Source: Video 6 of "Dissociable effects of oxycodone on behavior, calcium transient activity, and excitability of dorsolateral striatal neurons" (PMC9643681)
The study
The authors image neuronal calcium activity in the dorsolateral striatum or cerebral cortex of freely moving mice with a head-mounted miniature microscope (UCLA Miniscope V3), before and after an injection of the opioid oxycodone (3 mg/kg, IP) or saline.

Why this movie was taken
It is a cortical example, taken 15 min after oxycodone; Video 5 is the matching recording before the drug. An AAV carrying the calcium indicator GCaMP6f (brighter when calcium rises) under the pan-neuronal Syn promoter was injected into motor cortex (M1); neurons, described as layer II/III pyramidal cells, are viewed through a 1.8 mm GRIN lens. Single greyscale panel of raw video, without motion correction or background subtraction, so image shifts can occur; neuropil can also fluoresce. Recordings were captured at 20 Hz for about 5 min; this clip's playback speed and the portion shown are not stated, and about half of its frames are repeats. No clock or scale bar is visible.

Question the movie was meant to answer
What calcium activity do cortical neurons show 15 min after oxycodone, to be compared with the recording before the drug?

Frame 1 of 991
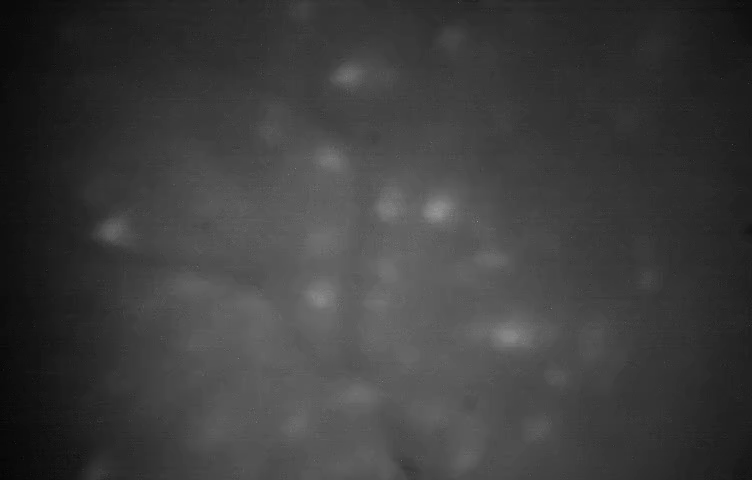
Layer II/III pyramidal neurons of motor cortex integrate input from thalamus, other cortical areas and neighbouring cells, held in check by local inhibitory interneurons. When they fire, voltage-gated channels let calcium into the soma, GCaMP6f binds it and brightens, and fluorescence then decays over some hundreds of milliseconds as calcium is pumped out and the indicator unbinds it; brightness is thus a slow, indirect trace of spiking. Because the Syn promoter is pan-neuronal, some labelled cells could be interneurons. Oxycodone activates mainly µ-opioid receptors, which in other work couple to Gi/o, open GIRK potassium channels and curb transmitter release. Cortical output could fall directly, rise if interneurons are silenced, or shift through altered arousal, dopamine and locomotion.

Fifteen minutes after the drug, a sparse set of perhaps eight somata stands out, including a neighbouring pair near the centre of the field, among fainter, blurred cells probably lying deeper or less active. The diffuse glow between them fits neuropil and out-of-focus neurons, and the dark branching bands are probably blood vessels absorbing light. One frame cannot separate a calcium transient from steady bright expression, so these cells are candidates for activity; any drug effect needs the pre-drug recording.

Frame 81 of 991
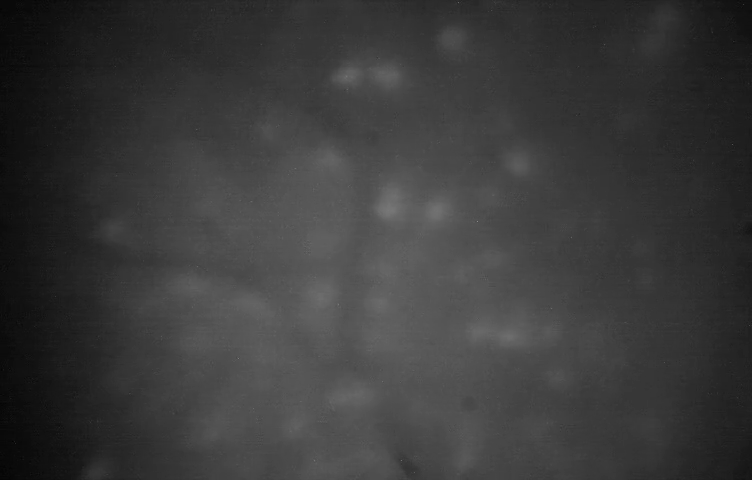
These neurons are firing at different times, each taking in calcium and then clearing it. The sequence resolves the earlier doubt: several bright somata were caught in transients, not just strongly expressing GCaMP6f. The cell at the far left and the one beside the central vessel dim gradually, as expected when spiking stops or slows and calcium is pumped out faster than it enters. Two lower-left neurons brighten together early and then fade, perhaps through shared input, though one coincidence cannot show that. The left member of the central pair brightens next as its partner declines, and later the companion of the uppermost bright cell and a cell to the upper right of the pair light up.

The vessels hold their positions, so tissue movement does not explain this turnover. A slight dimming of the whole field by the end could reflect quieter neuropil or an illumination change, and may exaggerate the last declines. Fifteen minutes after oxycodone, then, these cells are not silenced; whether activity has changed still needs the pre-drug recording.

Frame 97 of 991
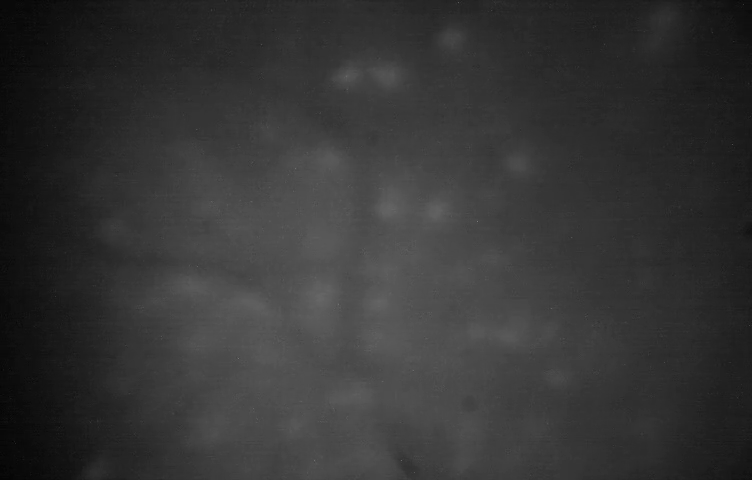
The network is in a lull: the neurons that were active are clearing calcium and no labelled cell visibly starts a new transient. The left member of the central pair, which brightened most recently, fades steadily until it is no brighter than its partner. The cluster of somata to the lower right sinks nearly into the background, and the cell to the upper right of the pair and the far-left neuron also fade. Such smooth, staggered declines fit calcium extrusion and GCaMP6f unbinding once spiking slows.

The fading is uneven. Cells flanking the lower central vessel and the glow along the left-hand vessel change little, so a global drop in illumination cannot explain it all. Those steadier sources are probably resting fluorescence or neuropil. The broader glow also weakens, more clearly to the right, perhaps because shared synaptic input or out-of-focus activity has eased. A brief shared pause is ordinary in cortex and need not reflect oxycodone.

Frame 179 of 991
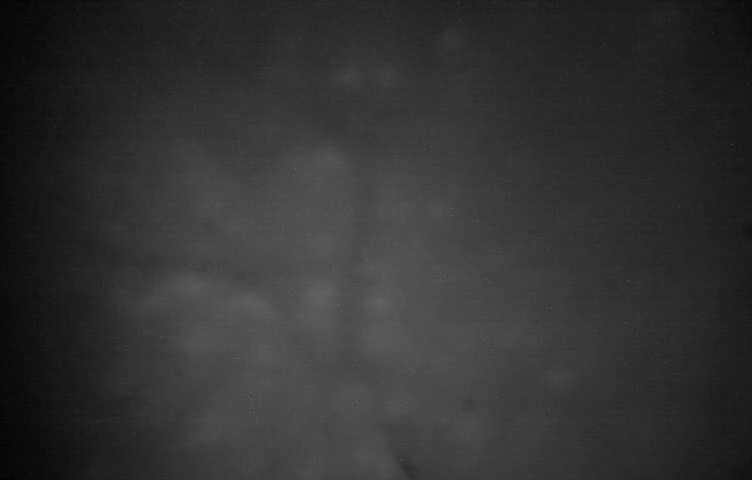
The lull deepens into near-silence: the neurons that had been firing keep clearing calcium, and no labelled soma visibly starts a new transient. The cell to the upper right of the central pair, the pair's left member and the lower-right cluster fade fastest, losing half their signal in about 30 frames. The pair's right member and the uppermost two neurons need about 40 frames and remain faintly visible. Those slower cells may have started with a larger calcium load, clear calcium more slowly, or have kept spiking at a dwindling rate.

Because GCaMP6f is dim at resting calcium, a neuron that disappears is quiet, not lost; most of its earlier brightness was evidently calcium-dependent. The glow along the left-hand vessel and the cells flanking the lower central vessel persist, and vessel edges stay in place, arguing against defocus or a mere loss of illumination. The synchrony probably reflects a drop in shared drive, perhaps from a change in movement or arousal, though neither is visible here. It cannot yet be attributed to oxycodone.

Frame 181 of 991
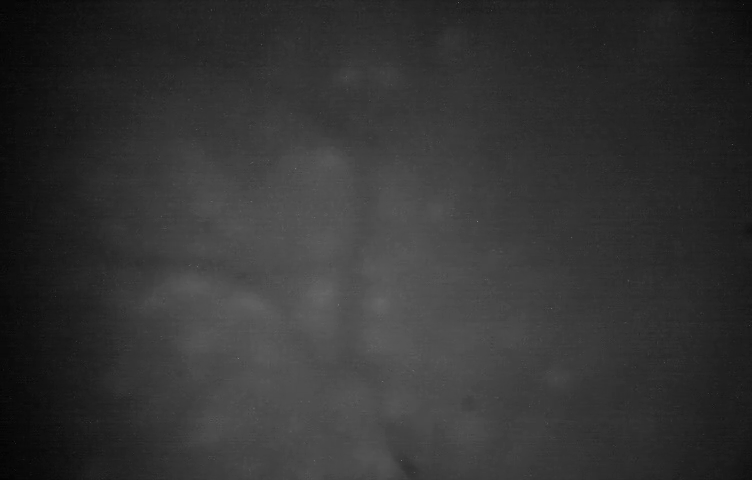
The network stays quiet: no labelled soma convincingly starts a calcium transient. The glow over the whole field lifts by about 2%, on both sides of the vessels, without singling out any cell. That could be the first hint of neuropil activity returning or a small illumination change, and it makes the two neurons flanking the lower central vessel look slightly crisper. Their own signal still fits resting fluorescence or low, sustained firing.

The uppermost two neurons remain only faintly visible, and the central pair shows no clear rebound. With about half the frames repeated, this step may contain only one new camera image. GCaMP6f usually takes some tens of milliseconds to brighten after a spike and several times longer to fade, so little change is expected even if a few cells have just fired. The step therefore extends the lull only briefly; it does not show how long the lull lasts or whether oxycodone contributes to it.

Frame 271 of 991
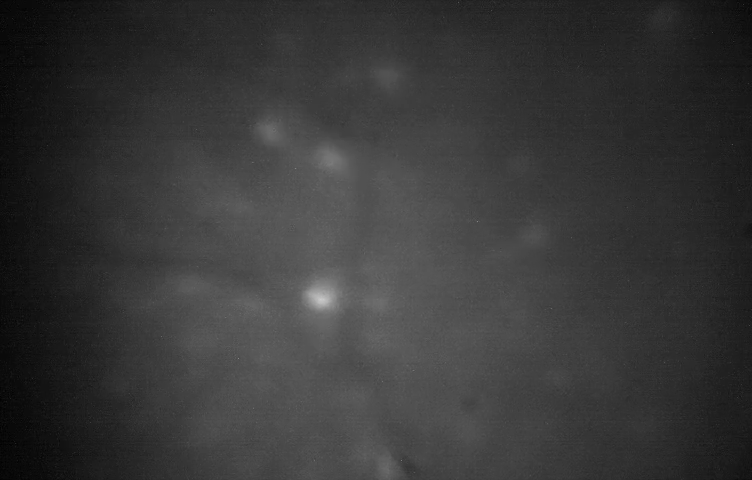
The lull breaks, and several neurons load with calcium again. The silence before that is not absolute: early in the interval the glow swells by about a tenth in the upper-right tissue and about half that on the left, then subsides, while two or three blurred cells to the right of the vessel brighten faintly. That unevenness suggests a brief, weak return of neuropil and out-of-focus activity rather than a lighting change. Halfway through, the cell just left of the lower central vessel brightens abruptly and keeps climbing, probably through a burst or continued spiking, and a blurred patch in the left-hand tissue lights up with it. The cell beside the vessel's upper end brightens shortly afterwards, dips and rises again, suggesting two bouts of firing. Its upper-left neighbour joins slightly later, and the right-hand member of the uppermost pair brightens late.

My earlier reading of both cells flanking the lower vessel as steady sources now holds only for the right one. Clear vessel edges at onset and that unchanged neighbour argue against refocusing or brighter illumination. Clustered but staggered onsets suggest renewed shared drive, perhaps with movement or arousal, recruiting cells to different degrees. The silence was therefore reversible, not a sustained shutdown by oxycodone.

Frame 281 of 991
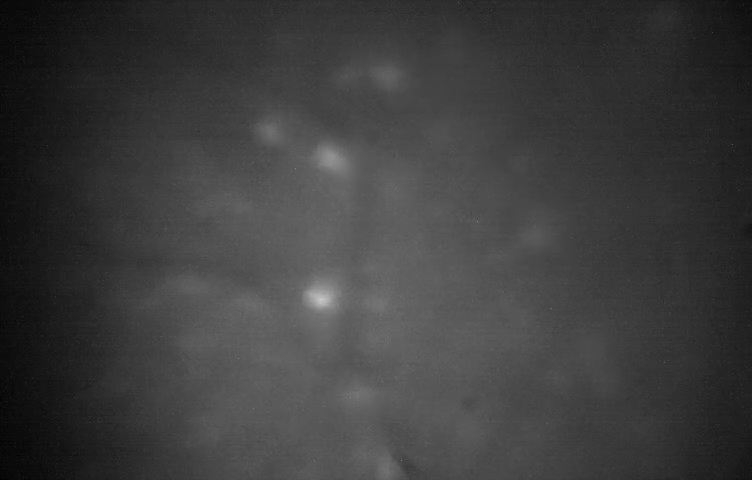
More neurons join the renewed activity, while the cell that led it begins to clear its calcium. A soma below the lower central vessel, barely visible at the start, loads steadily through the whole interval. The left member of the uppermost pair also emerges beside its already active partner, which keeps brightening. A diffuse patch far to the lower right brightens too, probably a deeper, out-of-focus cell or neuropil. The neuron beside the vessel's upper end changes most: it creeps up at first, then jumps over the last few frames, so it is probably spiking in a further bout.

The cell left of the lower vessel loses about a tenth of its peak signal, so calcium extrusion now outpaces entry and its firing has probably slowed. Its upper-left neighbour fades slightly. The broad glow strengthens by about a tenth, consistent with more neuropil or out-of-focus activity, although illumination could contribute. These differing courses, with vessels in place, point to continuing recruitment by shared input plus cell-specific firing rather than one synchronous discharge.

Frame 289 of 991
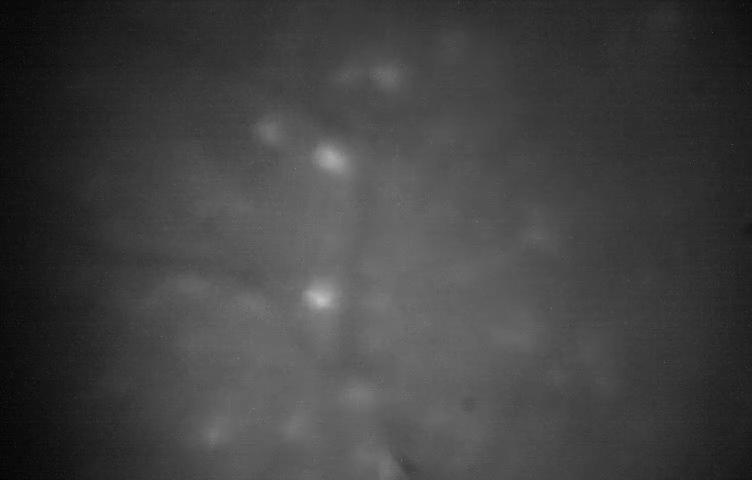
Recruitment spreads to two lower-left neurons, which start loading with calcium together midway through the interval; the outer one climbs slightly faster, so it is the clearer of the two at first. If these are the two lower-left cells that brightened together early in the movie, as their location suggests, a second coincidence strengthens the case for shared input, though direct coupling or chance remains possible.

The neuron beside the central vessel's upper end keeps climbing, gaining about a third more signal, so it is still firing hard. The cell left of the lower vessel, which opened this bout, dims by about a tenth, as if its firing is slowing. A blurred patch in the right-hand lower tissue also brightens, probably a deeper soma or local neuropil, while a fainter source above it weakens. The surrounding glow rises by about 5-10%, unevenly across the tissue, fitting wider neuropil activity, though illumination could contribute. The new somata brighten far more than their surroundings, so they are genuinely active.

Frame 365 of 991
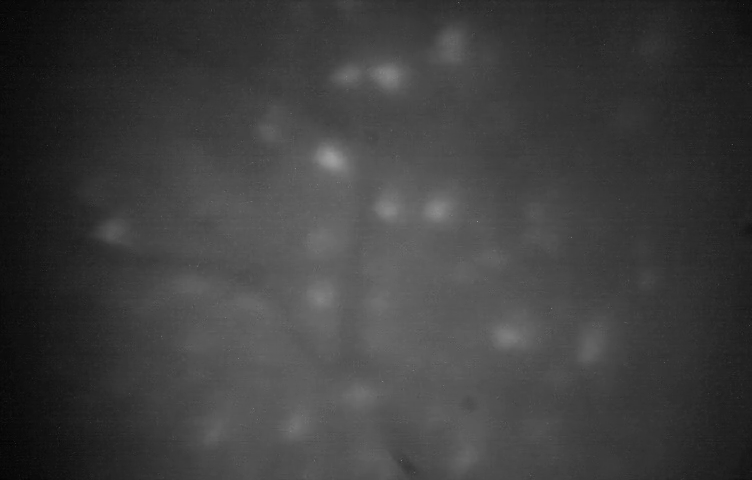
The active population turns over: neurons silent since the lull load with calcium in succession as the bout's first leader clears its own. The two lower-left cells peak first, then fade together. The right member of the central pair emerges next and its left partner soon after, along with a soma above the lower-vessel cell and a neuron beyond the uppermost pair. The lower-right cells strengthen one after the other, and the far-left neuron lights up late. Meanwhile, the cell left of the lower vessel declines throughout, as expected if its firing has slowed. The neuron at the vessel's upper end stays bright, so it is probably still spiking.

Many of these cells were active before the lull, which confirms that they had been quiet, not lost. The surrounding glow weakens as they brighten, ruling out stronger illumination. Spread-out onsets suggest changing drive, perhaps across phases of movement, filtered by each cell's inputs and local inhibition. Whether oxycodone alters this recruitment remains open.

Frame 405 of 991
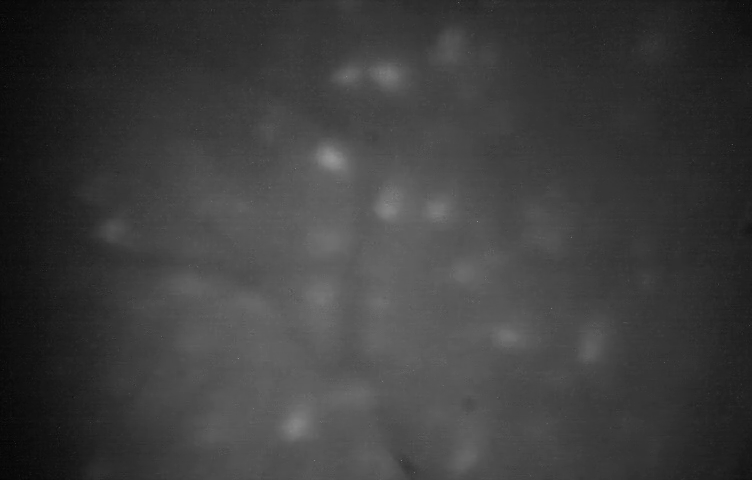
The cortical bout continues with a smaller second wave: most neurons recruited earlier are clearing calcium while a few load afresh. The inner lower-left neuron keeps fading for about the first half of the interval, then brightens abruptly, as expected from a new burst, and stays loaded. Its outer neighbour does not follow. The pair's two earlier near-coincident onsets therefore do not reflect obligatory coupling; any shared input must be partial or dependent on context.

At about the same time, a blurred source below and to the right of the central pair brightens, then eases. Signal also extends upward from the pair's left member, probably an overlapping deeper cell or a proximal dendrite. Meanwhile the pair's right member, the inner lower-right cell and the cell left of the lower vessel decline. The neuron at the central vessel's upper end stays bright, fitting sustained firing. Opposite changes among cells, with vessels in place, argue against an illumination or focus effect.

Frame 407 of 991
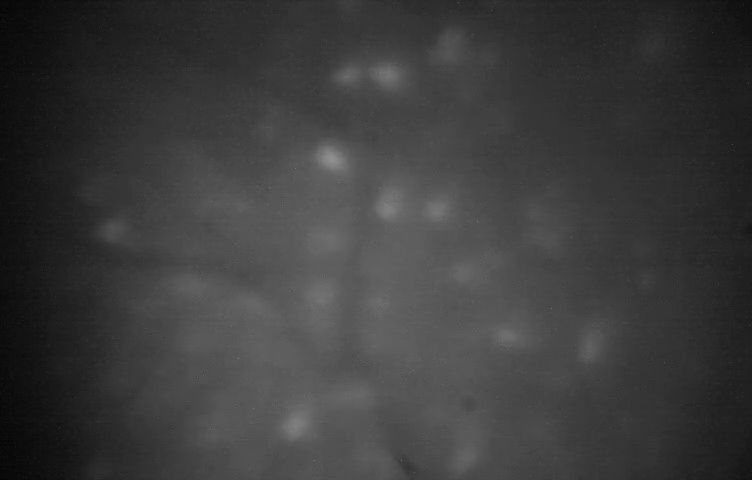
The bout carries on with its membership unchanged: the same neurons hold their calcium, and no labelled soma convincingly starts or ends a transient. The cell at the central vessel's upper end, the uppermost pair and the recently reactivated inner lower-left neuron keep nearly the same brightness. The glow over the whole field falls by about 2%, almost evenly, so a slight easing of neuropil activity or a small illumination change explains the marginally softer central pair better than selective calcium clearance.

Two frames, perhaps only one new camera image, are too brief for GCaMP6f to reveal much. A neuron that has just stopped spiking would still glow almost as strongly, because extrusion and indicator unbinding lag behind. The step therefore cannot tell sustained firing from the start of a decay in these cells, and it neither supports nor weakens the idea of partial shared input to the lower-left neurons.

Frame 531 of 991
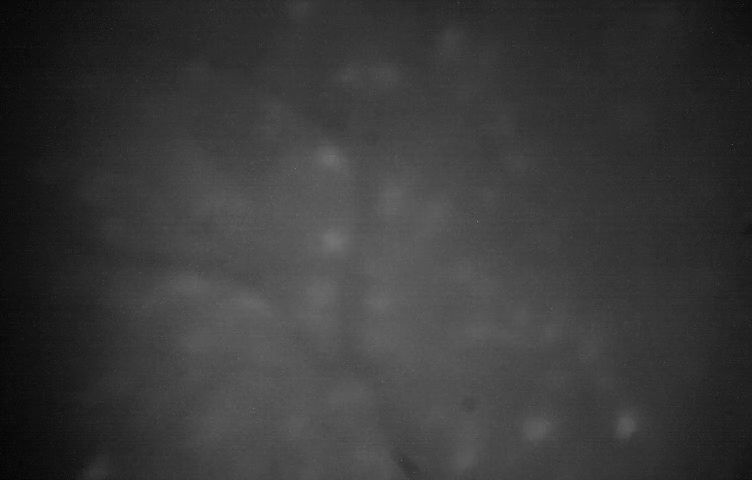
The long bout first changes membership and only later winds down. While its earlier members clear calcium, a fresh set loads within about the first third of the interval: a source touching the bright lower-right neuron and another beside it, two cells to the upper right of the central pair, a cell in the far lower-left corner and the source overlapping the upper edge of the pair's left member. The number of visibly active cells therefore stays near twenty until past the midpoint, then falls by almost half.

The uppermost pair fades steadily, the far-left cell and the central pair follow, and the neuron at the central vessel's upper end starts a slow decline only midway, so its sustained firing is probably slackening too. The inner lower-left neuron dims, rebounds and then nearly vanishes. A soma just above the lower-vessel cell, next to the one that lit up earlier in this bout, fires in two episodes. The source below and to the right of the central pair shows a single transient. Two neurons in the far lower-right tissue emerge, the outer one first, and remain loaded at the end.

These opposite courses, with vessel edges in place, make defocus or dimming light an insufficient explanation. Shared drive probably shifts to other cells before it eases. Unlike the earlier near-silence, this lull is incomplete, and neither pattern alone identifies an oxycodone effect.

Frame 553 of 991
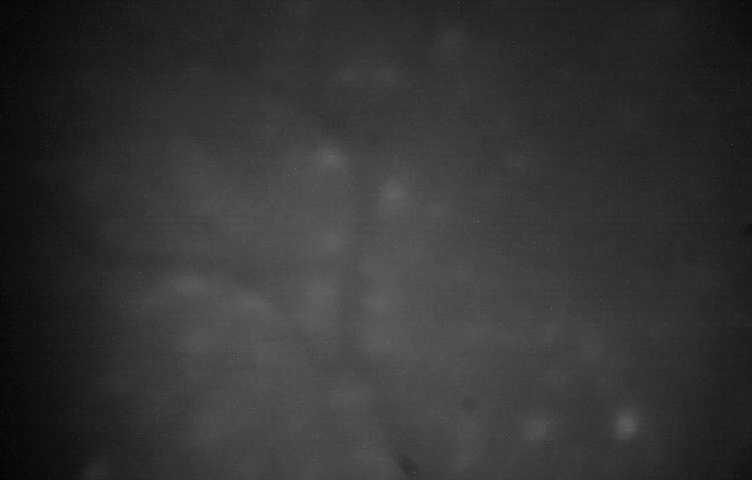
The network keeps winding down, but one source breaks in with a fresh burst. The source overlapping the upper edge of the central pair's left member stays faint for about the first half of the interval, then loads with calcium within a few frames and begins to ease by the end. So quick a rise and early a decline suggest a brief burst of spikes rather than sustained firing. The left soma just beneath it stays dim throughout, as does the right-hand member. The burst therefore belongs to a separate cell, probably slightly deeper, or less likely to a dendrite active without its soma, and whatever drove it did not recruit the pair.

Elsewhere calcium is being cleared. The soma above the lower-vessel cell fades steadily after its second episode. The inner of the two far lower-right neurons dims while the outer one stays loaded, so that late-recruited pair also diverges and the outer cell is probably still spiking. The surrounding glow weakens by nearly a tenth, consistent with waning neuropil activity, though illumination could contribute; it cannot explain the new transient.

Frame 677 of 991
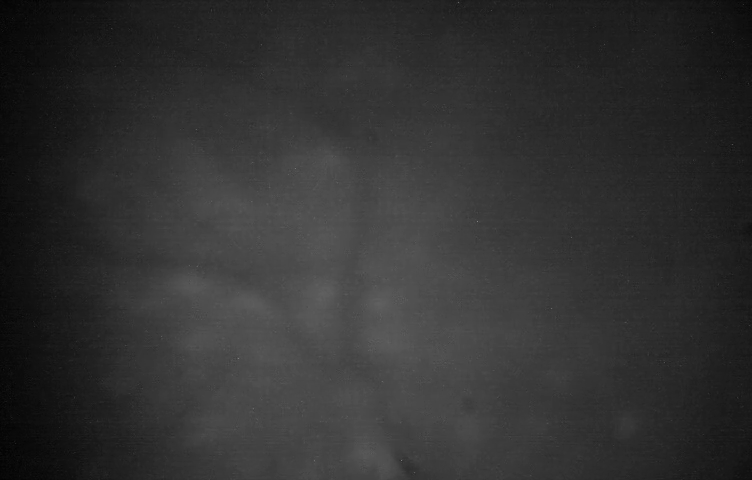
The network sinks into a second near-silence as its last active neurons clear calcium. The burst beside the central pair's left member fades first, almost gone within the first quarter of the interval, confirming that it was brief. The soma above the lower-vessel cell and the inner far lower-right neuron follow, then the cell at the central vessel's upper end, down to a diffuse remnant. The outer lower-right neuron declines slowest, taking roughly twice as long as most to halve, and is still faintly visible. Since all carry the same indicator, that slow course probably reflects dwindling spiking, a larger calcium load or slower clearance.

The pause has one interruption. About a third of the way through, the upper-left neighbour of the vessel's upper-end cell and a blurred patch in the left-hand tissue brighten together, then fade, without recruiting the rest. The lull I called incomplete has otherwise deepened. Signal along the left-hand vessel and beside the lower vessel persists, probably resting fluorescence or neuropil, so dimmer illumination cannot explain the selective losses. This second bout-to-lull cycle fits fluctuating drive, perhaps tied to movement or arousal; whether oxycodone lengthens such pauses needs the pre-drug recording.

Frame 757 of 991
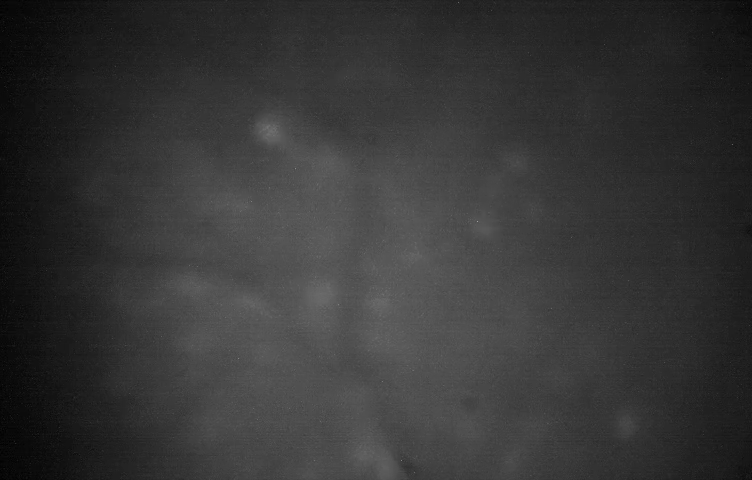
The second near-silence ends as shared drive apparently returns and several neurons load with calcium again. The quiet holds for nearly the first half of the interval. Then the upper-left neighbour of the cell at the central vessel's upper end begins to emerge, and soon it, a soma just right of the vessel, the outer lower-right neuron and a patch in the left-hand tissue are bright together. The soma right of the vessel fades quickly, as after a brief burst, while the upper-left neuron dips and brightens again, implying a second episode of firing.

A later group follows: the cell left of the lower vessel and two neurons farther right strengthen as the outer lower-right neuron eases. The lower-vessel cell led the previous bout but joins late here, so it is not a fixed trigger; inputs and excitability probably set each cell's timing. Its right-hand neighbour changes little, so the slightly brighter background cannot explain these transients. This second pause was also reversible 15 minutes after oxycodone.

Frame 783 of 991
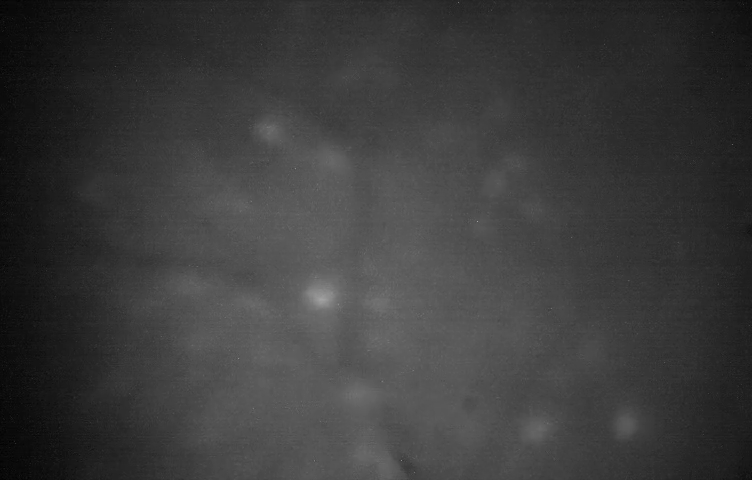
The renewed bout builds as drive spreads unevenly through the network. The cell left of the lower central vessel loads with calcium over roughly the first half of the interval and then stays near its peak, suggesting a run of spikes followed by enough firing to balance extrusion. The inner far lower-right neuron emerges during that climb, while its already active outer neighbour brightens again. The outer cell also led when these two were recruited before the second lull, so they may share input but differ in threshold or input strength; two instances do not establish a fixed order.

Later, the soma below the lower vessel appears, and the neuron at the vessel's upper end strengthens last. The former also followed the lower-vessel cell in the previous bout, though direct coupling is untested. Meanwhile the upper-left neuron and one cell to the right clear calcium as another just above that right-hand cell emerges. The surrounding glow rises modestly, but these opposite courses show cell-specific activity.

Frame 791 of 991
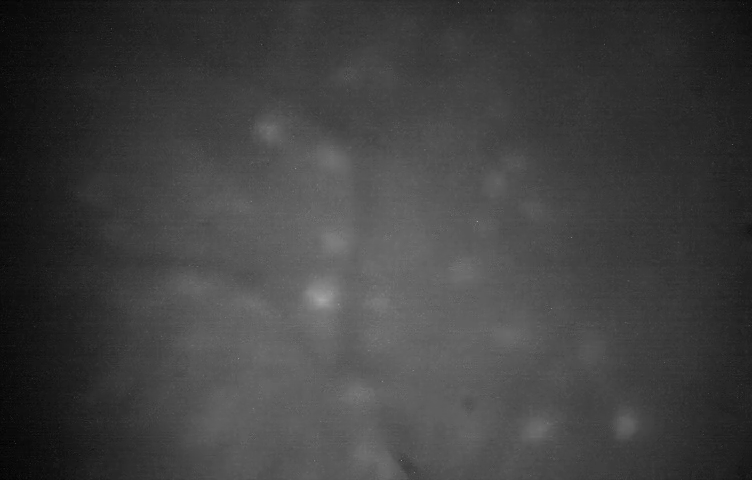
Recruitment widens again: drive reaches at least three cells that were quiet as the bout began. The soma just above the lower-vessel cell and two blurred sources to the right of the vessel leave the background together, within a single sampled image early in the interval. The soma ends up clearest; the blurred sources are probably deeper somata, although local neuropil is possible. Such fast, coincident onsets fit spiking driven by a common input, and they give no support to one of these cells exciting the others in turn.

The lower-vessel cell stays near its peak, so it is probably still firing. In the previous bout the soma above it fired while that cell was clearing calcium; now both are loaded together, so their relationship is not fixed. The far lower-right pair also holds its calcium. The surrounding glow rises by roughly 5-10%, more toward the bottom and right than at the upper left, which fits a sizeable rise in neuropil and out-of-focus activity. Brighter illumination alone could not produce these discrete new sources.

